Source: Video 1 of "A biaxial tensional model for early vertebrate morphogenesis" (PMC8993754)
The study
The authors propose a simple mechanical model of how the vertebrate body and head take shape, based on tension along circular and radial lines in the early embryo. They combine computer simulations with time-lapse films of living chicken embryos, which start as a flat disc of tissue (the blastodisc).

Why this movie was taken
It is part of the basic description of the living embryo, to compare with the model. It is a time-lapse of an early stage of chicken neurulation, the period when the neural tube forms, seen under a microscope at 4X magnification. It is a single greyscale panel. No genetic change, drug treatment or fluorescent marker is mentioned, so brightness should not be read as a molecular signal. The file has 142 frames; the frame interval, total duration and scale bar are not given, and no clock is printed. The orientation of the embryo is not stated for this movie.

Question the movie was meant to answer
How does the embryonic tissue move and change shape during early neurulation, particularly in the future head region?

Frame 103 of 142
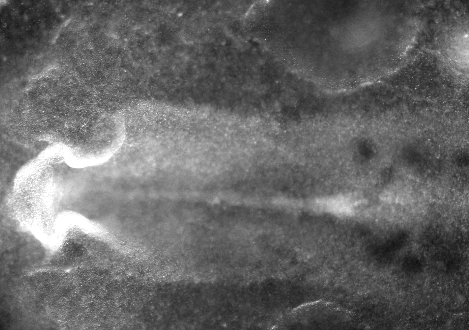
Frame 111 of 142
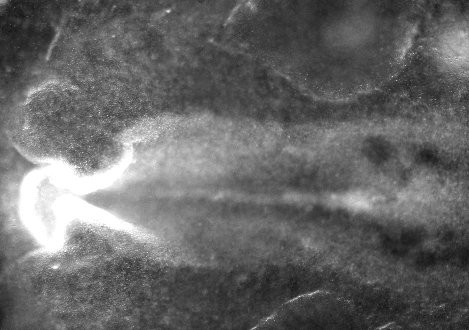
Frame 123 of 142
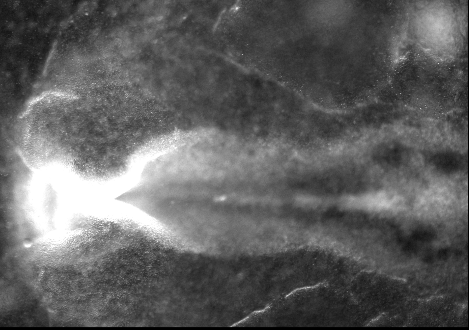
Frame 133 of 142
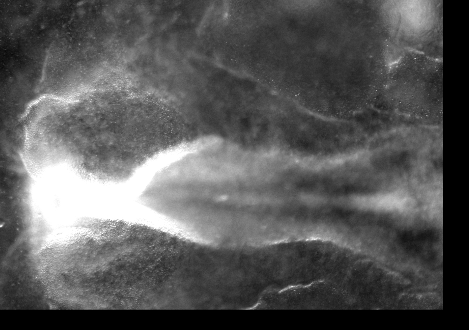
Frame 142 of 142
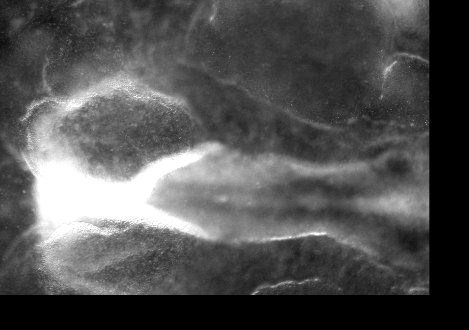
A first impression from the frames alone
A separate waist forms in the neural plate ahead of the advancing V, possibly a second site of fold approach. Seen: by frames 133-142 both plate margins sharpen and bow inward at a level between the midline mark and the node. The plate is wider just behind the V and flares again beside the node. The waist keeps narrowing while the V slows. Simple head-to-tail zipping would give a gap that widens steadily behind the V, not a second minimum. Established: chick neural tube closure has been described as multiphasic, with a separate fold contact near the hindbrain-neck level. Inference: the waist may be the start of that second approach site, appearing before the first zip reaches it.

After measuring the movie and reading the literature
Second narrowing behind the closing head folds
In one filmed chick embryo, while the neural folds zip shut from the head backwards, the still-open plate narrows at a second place further back, which fits the known separate closure point near the hindbrain-trunk border, although the film ends before the edges touch there.

What cannot be shown comes first. The film ends before the margins touch at the waist, nothing labels the tissue, somites cannot be identified, and this is one embryo. Whether the waist becomes a closure site is therefore untested here.

In the chick, the edges of the neural plate first meet in the head, and the meeting point, the V, then runs backwards. The first reader saw a second narrowing behind it. That is real: a constrained edge trace finds a second width minimum about 0.8 mm behind the V in 12 of 12 disjoint windows over frames 106-139, in agreement with an earlier trace from frame 112. The windows share a seed and are not fully independent.

Its timing is narrower than claimed. The waist keeps a steady 0.87-0.90 of the width of the bulge ahead of it until frame 124, so for that period it is just a shape being scaled down. From frame 127 the ratio falls in 5 of 5 windows, from 0.85 to 0.75. The V has by then slowed, from about 4 to 1 px per frame near frame 120. Extra narrowing thus follows the slowing, which overturns my earlier idea that it came first.

Several measurements count against a strong reading. Indentation measured from a chord does not deepen. The plate beside the V narrows faster than the waist. Two traces disagree at x=350. Column profiles had at least two failed points, and the late flare is overstated where the trace jumps to an outer line. The lower margin sharpens after frame 131, but the ratio was falling by then. Both sides move inward.

None of four other movies tests it; MOESM14, the closest, shows nearly straight margins and cuts off the posterior plate. The source paper prints the waist in Fig. 2b without marking it; text and supplement passages searched concern the eye kinks, and Figs 3, 7 and 9a do not show it.

The behaviour is published. PMC13680966 reports by live chick imaging that the posterior zip pauses in the hindbrain, and folds behind it, near the first somite, then bulge and touch. The order seen here matches.

I judge the known second closure region the likeliest account (0.7). Plain regional shape remains a serious rival (about 0.22), because of the long flat phase and the lack of contact. Cause and mechanism are untested. What is left as new is a width curve from one embryo.

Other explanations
1. Static regional shape: broad hindbrain, flare beside the node, not itself a contact site. For: ratio constant over frames 106-124, chord indentation not growing, no contact. Against: ratio falls in 5 of 5 windows from frame 127 and the narrowing rate peaks locally at x about 305-320. About 0.22.
2. Focus, tilt or contrast. For: sharpening after frame 131, saturation at the head; at x=320 the upper edge moves more than the lower. Against: the ratio starts falling by frame 127, and upper and lower distances from the midline both shrink (83 to 39 and 72 to 39 px). About 0.04 as the whole cause.
3. Margins are mesoderm or endoderm. Untested; they run continuously into the bright folds of the V. About 0.04.
4. Culture stress: the supplement warns that pre-neurulation embryos are stress-sensitive ex ovo. Untested.

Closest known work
PMC13680966 (opened, passages): nearest. Live imaging of control chick embryos (n=5): contact at midbrain at HH8, posterior zip pauses in hindbrain, folds at first somite pair bulge and touch, bounding the rhombocervical neuropore (first somite in 3 of 4, third in 1). Same: slowing zip plus second approach behind it. Differs: they see contact and somites; this is one unlabelled embryo, ending earlier. Left as new: only a width curve over time for one embryo. It cites van Straaten 1993 and 1996 for static descriptions (not opened).
PMC11525178 (opened, passages): force from fold apposition at the chick rhombocervical neuropore; different measurement.
PMC9823106 (opened, passages): stiffness and thickness at the third somite level; no such shape result in those passages.

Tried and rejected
First trace locked on the midline and black border, discarded. Unconstrained trace fails before about frame 110 and behind x about 370 after frame 136; repeated with a temporal constraint. Early onset of independent convergence: rejected. Dark paired patches as somites: rejected, about 65 px apart and asymmetric. MOESM14 as a repeat: rejected. Focus as sole cause: rejected on timing. Chord indentation as a sign of deepening: came out negative.

